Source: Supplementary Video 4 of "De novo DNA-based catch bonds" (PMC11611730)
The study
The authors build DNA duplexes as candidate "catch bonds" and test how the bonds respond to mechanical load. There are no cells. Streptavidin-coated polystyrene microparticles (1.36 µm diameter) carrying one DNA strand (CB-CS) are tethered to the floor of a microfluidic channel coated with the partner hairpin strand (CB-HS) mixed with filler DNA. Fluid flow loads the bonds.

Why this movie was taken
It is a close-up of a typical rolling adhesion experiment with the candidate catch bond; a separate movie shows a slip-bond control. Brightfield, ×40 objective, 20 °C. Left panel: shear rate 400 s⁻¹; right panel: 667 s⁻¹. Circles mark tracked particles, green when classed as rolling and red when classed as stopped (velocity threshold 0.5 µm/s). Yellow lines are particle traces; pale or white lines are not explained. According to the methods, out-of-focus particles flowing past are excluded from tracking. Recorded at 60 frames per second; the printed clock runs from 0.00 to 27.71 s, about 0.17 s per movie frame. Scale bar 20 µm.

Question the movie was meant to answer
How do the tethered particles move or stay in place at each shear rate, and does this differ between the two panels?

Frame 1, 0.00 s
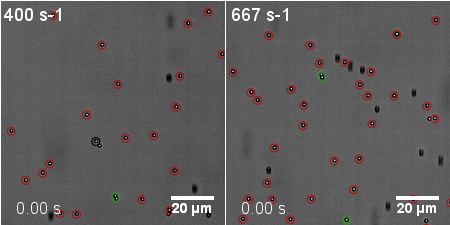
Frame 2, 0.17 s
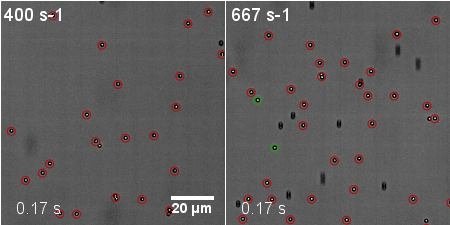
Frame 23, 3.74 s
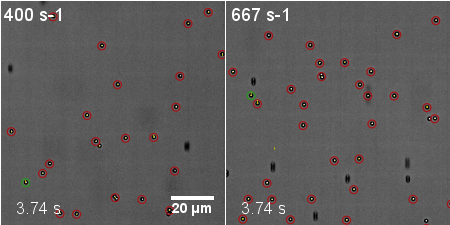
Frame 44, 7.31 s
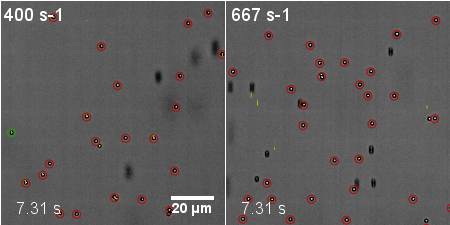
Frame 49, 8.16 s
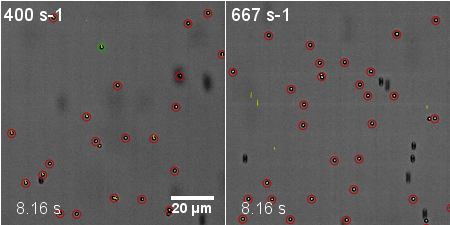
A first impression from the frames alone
Two neighbouring rollers detach within one or two movie frames of each other while unbound particles pass close by. Seen: two particles only about 5 µm apart roll at similar speed, travel just over 2 µm each, and are lost by 4.76 and 4.93 s. At 4.59 s about three dark unbound particles lie within a few micrometres of them. Independent bond failure would rarely put two of the few losses so close in space and time. Inference: collision or flow disturbance from passing particles, or from the first roller as it left, may have stripped the second. If so, part of the apparent force response is caused by traffic, which probably differs with shear and particle density. A shared weakly coated floor patch is an alternative, and one event may be chance.

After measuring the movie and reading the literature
Two neighbouring rolling beads let go almost together
Two beads rolling side by side under strong flow came off within about 0.3 s of each other, but they were two of only four beads that moved, all four lost in the first 5 s, and this movie cannot show that passing beads knocked them off.

The question is whether passing beads stripped two neighbouring rollers. It cannot be settled here: frames are 0.17 s apart, and the step-size test in this panel has power of only 0.52.

The observation holds. At 667 s⁻¹ A is last seen in frame 28 and B in frame 29. They began 4.7 µm apart and travelled 2.2 and 2.0 µm. The raw image at both positions is empty in the next five frames. Three free beads lie near them in frame 28; none touches, and none detected is close to B in its last frame.

The context makes the event more ordinary. Four beads are lost, all by frame 29 of 164. They are all of the beads that moved more than 0.3 µm: 4 of 4 movers gone, against 0 of 31 others. At 400 s⁻¹, 0 of 10 movers is lost. So the losses at 667 s⁻¹ come from a loosely held minority that empties early. Within that window, A and B would leave within one frame of each other 10% of the time. Demanding closeness too gives 0.5%, a criterion chosen after the fact.

Some measurements favour traffic. A's last frame is the only one in this panel with three free beads within 6.5 µm of a bound bead; the chance of a crowded frame before one of four losses is 0.5%. A and B took larger steps near free beads (p = 0.038 at 6.5 µm, 0.005 at 10 µm; not at 5 or 8 µm), uncorrected for about 20 tests and partly due to one hop. In the slip-bond movie one bead slipped about 15 µm and was caught again, after a free bead passed about 6 µm away.

Others do not. B, C and D show no close pass in their last frame. Ten rollers at 400 s⁻¹ show no significant response in a well-powered test, though the direction is positive. Anchored survivors saw 268 close passes without loss, but they are a poor test of loose beads.

The paper does not mention paired loss or traffic where I read it. Its supplement shows uneven coating and fast early loss followed by a plateau, and attributes much variation to bond density. That is an analogy: those beads were larger and slip-bonded, and coating under A and B was not imaged. A related cell study finds that neighbours alter local shear.

Verdict: a real, single event. Seen: two of four loose beads leaving almost together. Inferred: weak bonding, with chance or a shared patch. Traffic is neither shown nor excluded; the 60 frames per second recording would decide.

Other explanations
1. A passing bead or its flow disturbance released A (about 15%).
 - For: A's last frame is the only bead-frame in the 667 panel with 3 free beads within 6.5 µm. The two tested movers, A and B, step 0.116 vs 0.065 µm with a free bead within 6.5 µm (n = 11, p = 0.038) and 0.110 vs 0.039 within 10 µm (n = 28, p = 0.005). One slip bead slipped about 15 µm after a pass about 6 µm away.
 - Against: radii 5 and 8 µm give p = 0.50 and 0.11; no correction for about 20 tests; the 6.5 µm effect shrinks to 0.084 vs 0.060 without one hop. Catch 400 s⁻¹: p 0.08-0.23 over five radii, always in the positive direction but not significant; slip 400: p 0.50-0.98; slip 667: p 0.18-0.88 with low power. Anchored survivors had 268 bead-frames with a pass within 6.5 µm and 5 with two or more, no loss; but anchored beads are a poor test of loose ones.
 - Traffic is heavy: about 0.27 expected passes within ±2 µm per bead per 0.17 s, assuming about 775 µm/s, scaled from the 160-170 px per frame peak at 400 s⁻¹ (inference). Movers probably survived several.
2. A struck or disturbed B on leaving (about 5%). A was upstream, but 2.8-3.2 µm to the side (two bead diameters), and had gone by frame 29 while B was still bound.
3. Same disturbance hit both in sequence (about 8%). Cannot be excluded without raw frames; B has no visible pass in its last frame.
4. Tracking artefact (<2%). Rejected by the raw-image check.

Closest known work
- PMC11611730 (source, opened): nearest. Same: early loss of a weakly held subset, with variation attributed to bond density. Differs: its loss curves are for 15-nt slip bonds on 4.34 µm beads. Left as new: one catch-bond panel in which 4 of 4 movers leave, two of them neighbours.
- PMC3281875 (passages read). Relative position of neighbouring tumour cell and leukocyte, including collision and detachment, changes local shear. Differs: deformable cells, wall shear 50-250 s⁻¹, no test of one stripping another.
- PMC7013535 (abstract only). Single-cell catch-bond rolling with critical shear for detachment; no neighbours.
No paper on release of rolling beads by passing beads was found in 5 searches, which cover titles and abstracts only.

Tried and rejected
- Rolling label vs near pass, shuffled within bead: no excess in four panels (p 0.27-0.97 at 6.5 µm).
- Step size vs near pass, five radii: only catch 667 reached p < 0.05, at 6.5 and 10 µm. Positive control at 6.5 µm (a quarter of passes given a 0.2 µm hop): power 1.00 (catch 400), 0.52 (catch 667), 0.99 (slip 400), 0.40 (slip 667). So the 667 panels cannot settle it. At 4 µm catch 667 has no events and its printed p is meaningless. Power figures in a check are superseded.
- A-B synchrony: disappears without one hop (0.27 to -0.07). 10 movers at 400 s⁻¹: mean pair r = 0.013, but the closest pair is 8.5 µm apart.
- Following single free beads at 667: no clear lane-matched peak.
- Corrected from my first draft: the slip movie is not free of release; one bead slipped and was caught. Interpretation changed from 'not supported' to 'cannot tell'.
- Not possible here: full-rate frames; repeat at low bead density.

